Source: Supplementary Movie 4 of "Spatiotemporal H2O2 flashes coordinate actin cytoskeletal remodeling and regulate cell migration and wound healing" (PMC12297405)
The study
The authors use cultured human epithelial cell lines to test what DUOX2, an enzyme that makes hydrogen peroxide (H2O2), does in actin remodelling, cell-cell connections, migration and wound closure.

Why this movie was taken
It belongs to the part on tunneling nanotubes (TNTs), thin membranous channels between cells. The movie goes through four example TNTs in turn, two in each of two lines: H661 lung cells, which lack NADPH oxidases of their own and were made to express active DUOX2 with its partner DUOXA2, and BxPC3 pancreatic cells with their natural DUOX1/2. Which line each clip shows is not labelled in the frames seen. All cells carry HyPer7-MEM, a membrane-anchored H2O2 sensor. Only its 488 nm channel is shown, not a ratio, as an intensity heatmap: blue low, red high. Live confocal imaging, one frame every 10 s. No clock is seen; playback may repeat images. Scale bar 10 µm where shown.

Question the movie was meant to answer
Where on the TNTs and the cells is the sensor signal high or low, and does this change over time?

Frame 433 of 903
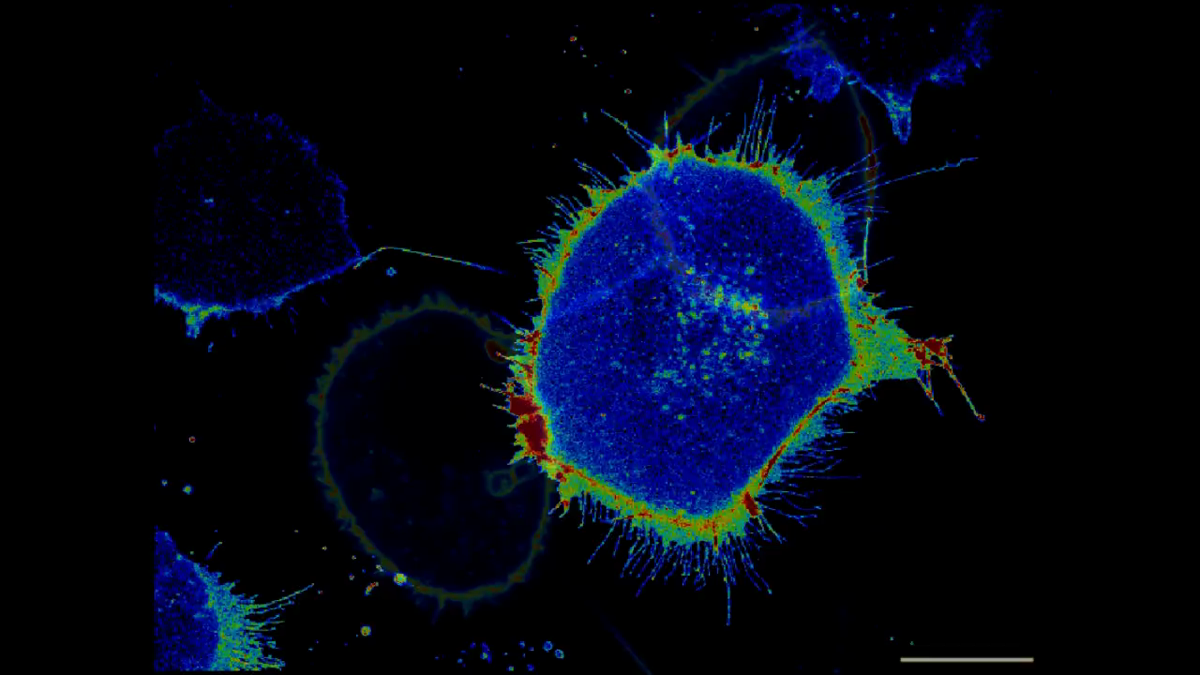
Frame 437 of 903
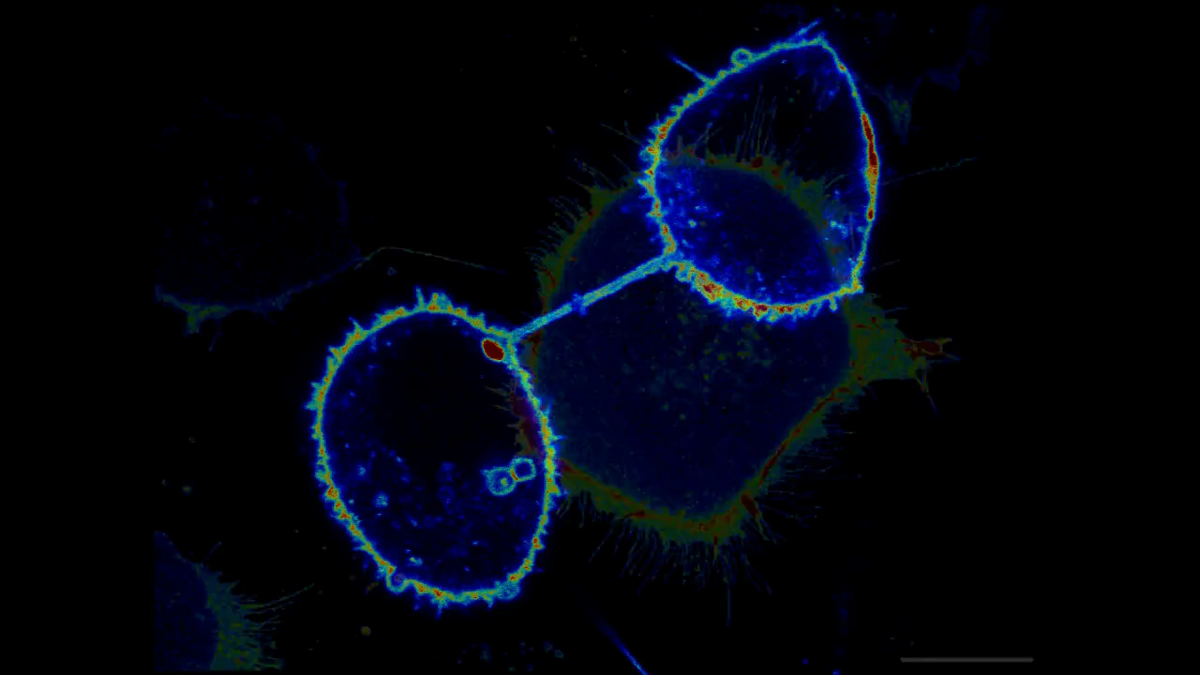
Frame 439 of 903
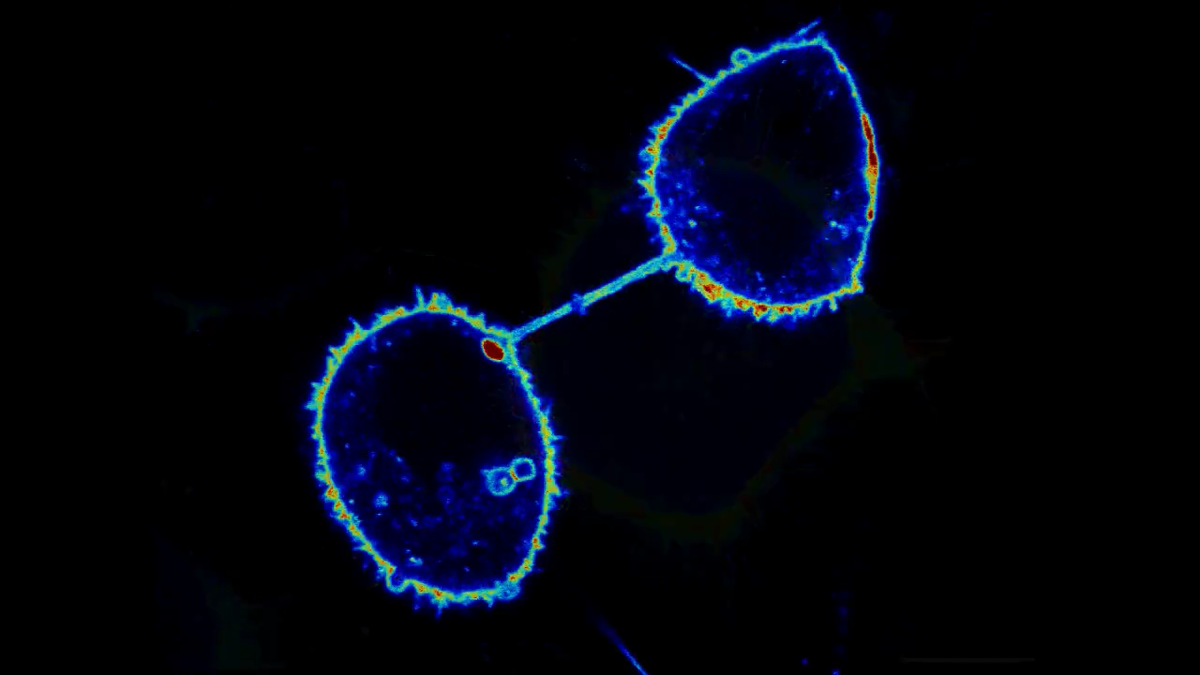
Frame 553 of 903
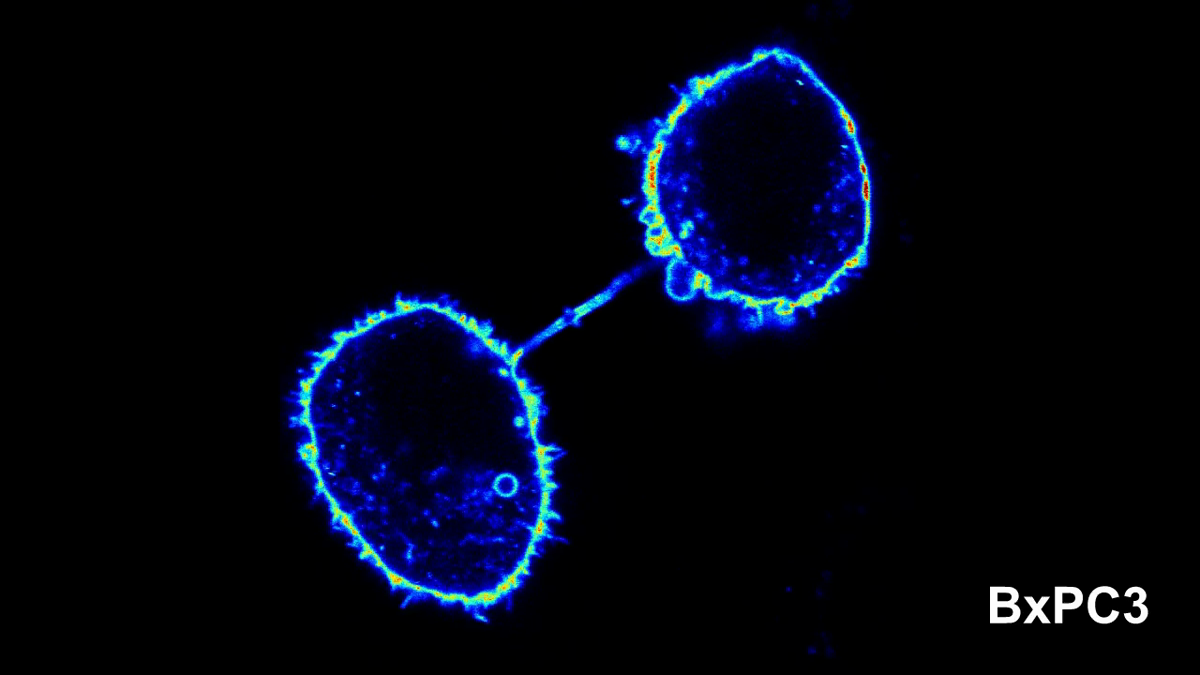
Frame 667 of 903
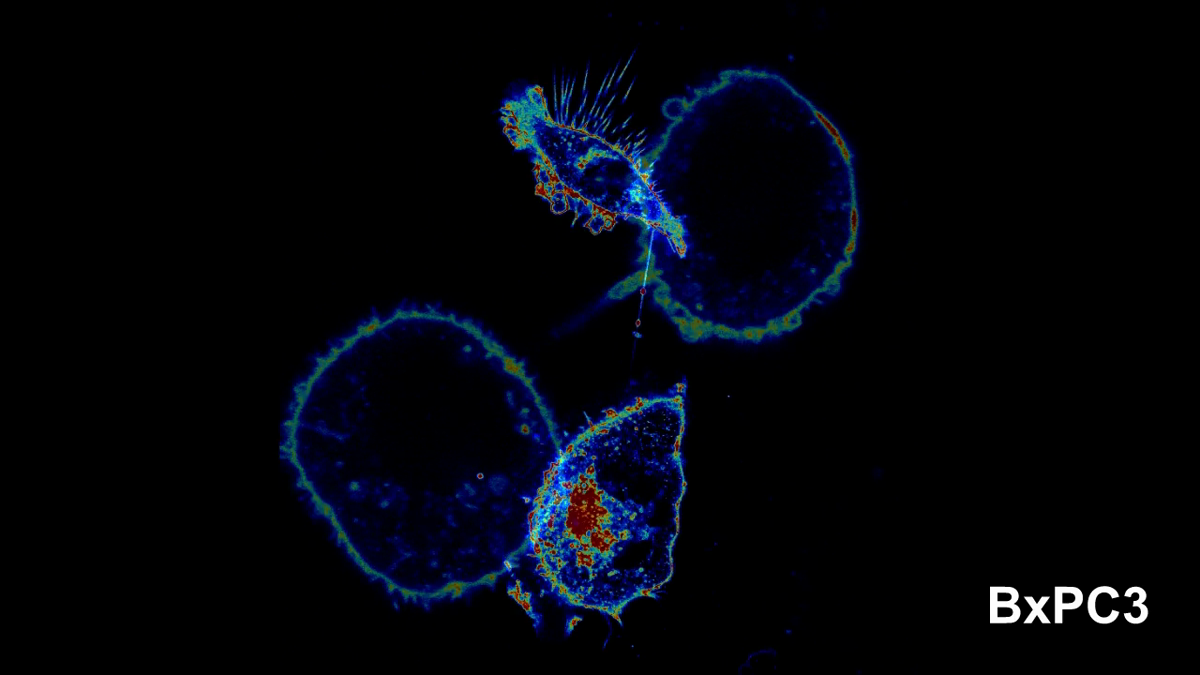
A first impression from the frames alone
Swellings travel one way along one half of the bridge, toward a cell that then starts to bleb. Seen: the tube wall parts into spindle swellings between collar and upper cell (clear at 592 and 618). The notes track them moving to the upper cell at about 493-507 and again at 583-637. Blebbing of that cell is first obvious at 541, after the first swellings. Known: blebbing usually reflects raised cortical contraction and pressure, which would tend to push fluid out of that cell into an open tube. Inference: if the tube is open to the upper cell, movement toward it is unexpected for passive pressure flow. Membrane pulled by tension, motor-driven cargo or a contraction wave in the tube wall would fit better. Fluid or calcium entering through the bridge could even help trigger blebbing, but the order rests on one cell.

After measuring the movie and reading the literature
Swellings leave the middle of one cell bridge
On one bridge between two pancreatic cancer cells, swellings late in the clip travel outward from a fixed collar toward the cell that blebs more, and the bridge looks more like a leftover of cell division than a tunneling nanotube, though no marker proves it.

Limits first. This is one bridge. Direction is established for the later swellings only, regular timing is not established, and neither the identity of the tube nor the cause of the swellings can be tested in this clip.

The first BxPC3 clip shows two rounded cells joined by a straight tube with a fixed collar near its middle. I removed repeated playback frames (45 images, 10 s apart), straightened the tube, aligned it to the collar and measured its width.

From frame 577 to 647, hollow swellings step from the collar toward the upper cell. Without linking any peaks, width profiles match best when shifted 19 px outward; 14 of 14 image pairs favour outward, and shuffled image order did not reproduce this in 2,000 trials. In the earlier episode (487-537) swellings are visible, but only 4 of 10 pairs favour outward (p 0.70). Hand-linked runs there look outward, yet I chose the links, and nearest-peak linking over the whole period gives 24 outward and 10 inward steps. Hand-linked intervals are about 27 s; blind autocorrelation supports this weakly late (p 0.047, five lags tried) and not early.

Visible swellings are confined to the upper half. The lower half varies far less, with a weak, window-dependent bias toward the lower cell.

The order with blebbing is not as claimed. Blebs are present from frame 441. Bleb-like area later rises from about 780 to 1350 px2 and falls again; the lower cell has brief peaks but no sustained rise. One pair cannot show cause.

I infer that the tube is more probably a division bridge with a midbody than a tunneling nanotube: the collar is central, fixed, wider than the tube and dim for membrane, between two similar round cells. The other BxPC3 pair has paired mid-bridge spots, but its cells are spread and dissimilar. If this is right, a dense midbody may limit flow, and each arm may behave as part of its own cell. Travelling cortical or membrane waves, drifting pearling and hidden cargo all remain open. A shape wave does not reveal fluid direction, so the conflict with pressure flow is not established.

The paper mentions vesicle bulges moving along TNTs, citing this movie and an H661 still. Supplementary Figs 2 and 3 do not show this train. The nearest work opened, PMC3909275, reports tubules moving along division bridges to a daughter. What is left as new is repeated outward dilation of the bridge itself, in one case; the 1977 bridge study could not be opened.

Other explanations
Rivals on cause. 1) Passive tension or pressure pearling drifting toward the upper cell (about 30%): for, upper arm wider, swellings grow as that cell rounds, irregular timing fits; against, steady late outward steps are not specifically predicted. 2) Motor-driven vesicles or cargo (about 20%): for, one direction late, and the paper calls moving bulges vesicles; against, no separate bright body or ring seen in the lumen; unlabelled small cargo not excluded. 3) Focus tilt or wobble (about 10%): for, tilt is real (upper end 537-573, lower half after 593) and some early swellings are kinks; against, hollow bulges in consecutive in-focus late images move relative to the collar. Aliasing at 10 s: late runs E (51, 62, 73, 86 px) and F (20, 46, 69, 92 px) argue against; for the early episode it is not excluded.
Rival on identity: a true TNT (about 30%).

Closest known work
Nearest opened: PMC3909275 (passages): anillin-septin tubules extruded from the intercellular bridge move along it to a daughter cell and are reabsorbed; cites ripples on bridge arms. Same: movement along a bridge to the cell body. Left as new: hollow dilations of the bridge itself, repeatedly outward, on the arm of a blebbing cell (n = 1).
PMC12297405 (source, opened): moving bulges along TNTs, unmeasured.
PMC6997949 (opened, passages): bulges travelling to the cell body on thin filopodia, or saltating both ways; differs in structure.
PMC9730121 (opened, passages): bridge tension review; no travelling dilations in the passages read.
PMC7018976, PMC5762918 (abstracts only): beaded nanotube model; shape-coupled cortical waves in immune cells.
PMC2111417 (Mullins and Biesele 1977): not available to open; from memory it may describe waves in such bridges, which would make this already known.

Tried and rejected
Withdrawn after rechecking: 'confirmed' for both episodes (early one fails); '27 s periodic' as a result; 17 of 17 steps as independent proof; 'lower cell stays steady'. Focus tilt alone: rejected for the late episode only. Repeated playback frames removed first. Collar mis-detected in five late images (613, 623, 637, 653, 657) and interpolated in the lag tests; four fall in 577-647. Checks printed nothing; rerun as 16 and 22. H661 clip 2's single slow bright bulge is a different event, not a repeat. Swellings as cause of blebbing: not supported.

